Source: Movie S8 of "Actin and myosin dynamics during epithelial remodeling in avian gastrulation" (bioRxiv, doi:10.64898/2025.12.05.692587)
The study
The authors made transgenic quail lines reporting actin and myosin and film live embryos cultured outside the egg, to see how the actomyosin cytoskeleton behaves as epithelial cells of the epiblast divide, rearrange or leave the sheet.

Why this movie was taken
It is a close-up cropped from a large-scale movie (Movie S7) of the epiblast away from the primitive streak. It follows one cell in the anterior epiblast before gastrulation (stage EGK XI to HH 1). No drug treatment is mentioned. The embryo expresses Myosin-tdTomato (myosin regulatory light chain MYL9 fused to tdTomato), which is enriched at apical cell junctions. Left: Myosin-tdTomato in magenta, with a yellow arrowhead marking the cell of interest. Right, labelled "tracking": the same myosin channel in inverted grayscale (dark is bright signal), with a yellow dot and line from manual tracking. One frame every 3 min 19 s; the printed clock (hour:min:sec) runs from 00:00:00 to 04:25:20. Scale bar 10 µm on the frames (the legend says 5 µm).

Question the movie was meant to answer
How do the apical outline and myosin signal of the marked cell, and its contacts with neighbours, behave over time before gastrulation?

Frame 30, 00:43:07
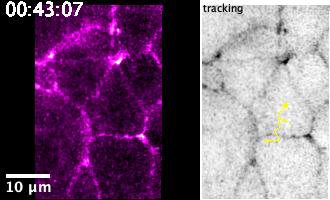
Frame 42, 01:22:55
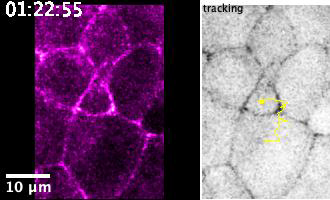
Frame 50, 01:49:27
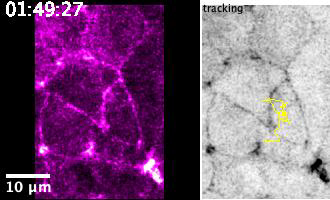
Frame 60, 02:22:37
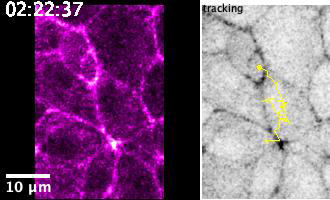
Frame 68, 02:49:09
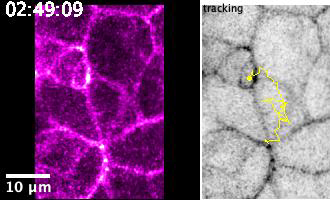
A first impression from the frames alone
Both re-expansions of the marked apex coincide with division-like events next door; a later one fails to reopen it once myosin has condensed. Seen: the marked apex gains area twice. The first gain is around 00:36:29-00:43:07, as two intense MYL9 foci and a band cross the large neighbour. The second is around 01:36-01:49, with intense foci at the far edge of the cell below. A third division-like event, the cable at 03:28:57 that collapses by 03:38:54, comes after the apex has condensed to a solid focus at 03:19:00, and no clear lumen returns. Known: mitotic rounding and cytokinesis in chick epiblast loosen contacts and allow intercalation. Inference: neighbour divisions may repeatedly reset an early, unratcheted constriction, until a small-apex, myosin-dense state no longer yields. Ingression would then be a contest between cell-autonomous contraction and division-driven fluidity. Only three events are available, the third is farther away, and lengthening at 01:39:30 is already under way before the nearest patch appears.

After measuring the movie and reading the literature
Ingressing cell reopens twice as neighbours divide
In one quail embryo before gastrulation, one cell that was shrinking its surface to leave the outer layer widened again twice, each time around when a touching neighbour divided, but one cell and two divisions cannot show that division was the cause.

What is missing comes first. No test here separates cause from coincidence: there is one cell, no division block, no nuclear or membrane marker, and Movie S7, which holds this cell, is too coarse to measure it.

What is seen is that the marked cell does not shrink steadily. Its apex (hand outlines) starts near 75 um2, doubles to 155 um2 at 00:49:45, falls to 36 um2 at 01:19:36, reopens to 95 um2 at 01:46:08 and is back to 34 um2 at 01:59:24. Both excursions exceed the outline error.

Two touching neighbours divide in this period, and both gains (2 of 2) lie beside one of them. The cell above shows furrow foci at 00:36:29; the cell below closes a furrow between about 01:49 and 01:56. Each gain begins before the furrow: roughly 10 min in the first, 15-20 min before closure in the second. The sequels differ. After the first, the apex appears wedged between the daughters and stays wide for about 20 min. At the second, it stretches towards the mitotic cell, then collapses as the furrow closes and a probable daughter spreads.

The third event does not carry the weight placed on it. The cable at 03:28:57 lies about 20 um away with cells between, so whether condensed myosin resists a neighbour's division is untested.

Several measurements go against a division cause. The chance of both onsets falling near a furrow is 0.06-0.14, with windows chosen afterwards. The cell's own perimeter myosin drops at both onsets, more than whole-frame contrast does, as expected if it relaxes by itself, although a fading shared wall would look alike. The second gain starts before rounding is visible. In Movie S1, one narrow non-ingressing neighbour at a furrow widens several-fold and ends between the daughters, but two other neighbours compared do not.

The paper reports slow early ingressions, extensive division and separating daughters, and plots area only for streak cells; its still series of another early cell shows no reversal. Reversal is known: Voiculescu et al. described repeated incomplete delamination in chick epiblast. Division-driven intercalation is known too. What remains is the pairing of the two in one cell.

My reading is that ordinary division-driven rearrangement contributed to at least one reopening (about 50%), with self-driven relaxation the main rival. Both falls, -5.4 and -4.5 um2/min, are no slower than the streak average, but the second may be passive, and the final closure took about 80 min without a clear reversal, so reversals alone do not explain slow ingression. Area traces of the authors' 23 early cells, aligned to adjacent divisions with shuffled controls, would settle it.

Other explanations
1. Cell-autonomous relaxation or incomplete delamination cycles, with divisions coinciding by chance (about 38%). For: own perimeter myosin drops at both onsets; repeated incomplete delamination is published for chick epiblast (PMC4029171); division is frequent (cycle about 6 h, PMC7511600); p 0.06-0.14. Against: elongation is directed at the dividing cell.
2. Focus, projection or outline error (about 7%). For: walls fade at frames 24, 27, 45-50 and contrast falls mildly. Against: vertices move and gains are x2-2.6.
3. In event 2 the marked cell itself divides, the bar at frames 51-53 being its furrow (about 8% for that event). For: marked area plus the new small cell roughly equals the area before. Against: a strip already lies between the apex and the furrow line at frame 50; foci below merge like a closing ring; the marked cell never rounds.
4. Myosin pulses without division: present at this stage, but the paper says they give minor deformations, so unlikely for x2 gains.

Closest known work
Nearest, opened: PMC4029171 (Voiculescu 2014). Chick epiblast cells show "repeated cycles of incomplete delamination" and its model lets tethered cells re-incorporate, less likely with depth. Same: reversible early ingression, fading with progress. Left as new: only the timing of 2 reversals in 1 cell beside 2 adjacent divisions, with apical areas.
PMC7511600 (review, opened in part): reports, after Firmino 2016, that mitotic cells round, weaken contacts and let other cells intercalate between daughters. Same mechanism, not applied to an ingressing cell. Firmino 2016 itself was not found in the index.
PMC10171865 (mouse ratchet, opened in part): ratchet constriction at the streak, fluctuating apices before; no mitosis link in the passages read.
PMC10570144 and PMC8460252 (abstracts only): apical area in a cell's own mitosis; incomplete delamination with retained contacts in zebrafish.

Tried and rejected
Automatic watershed on S8 (flooded faint walls), replaced by hand outlines with snapping, made by one observer who knew the hypothesis. Dot-based tracking (contaminated by the track line). S7 area test: positive control failed, so no conclusion. S1 segmentation is unreliable for most cells; only 24, 14 and 21 are used, and no um2 scale was derived. Event 3 as a test of resistance: rejected, not adjacent. The idea, in my first draft, that early ingression is long mainly because of reversals: withdrawn, since the cell then took about 80 min from 34 um2 (01:59:24) to a solid focus (03:19:00) without a clear re-expansion, and the second fall may be passive squeezing by the daughter. Searches found no direct report of neighbour mitosis reversing delamination.

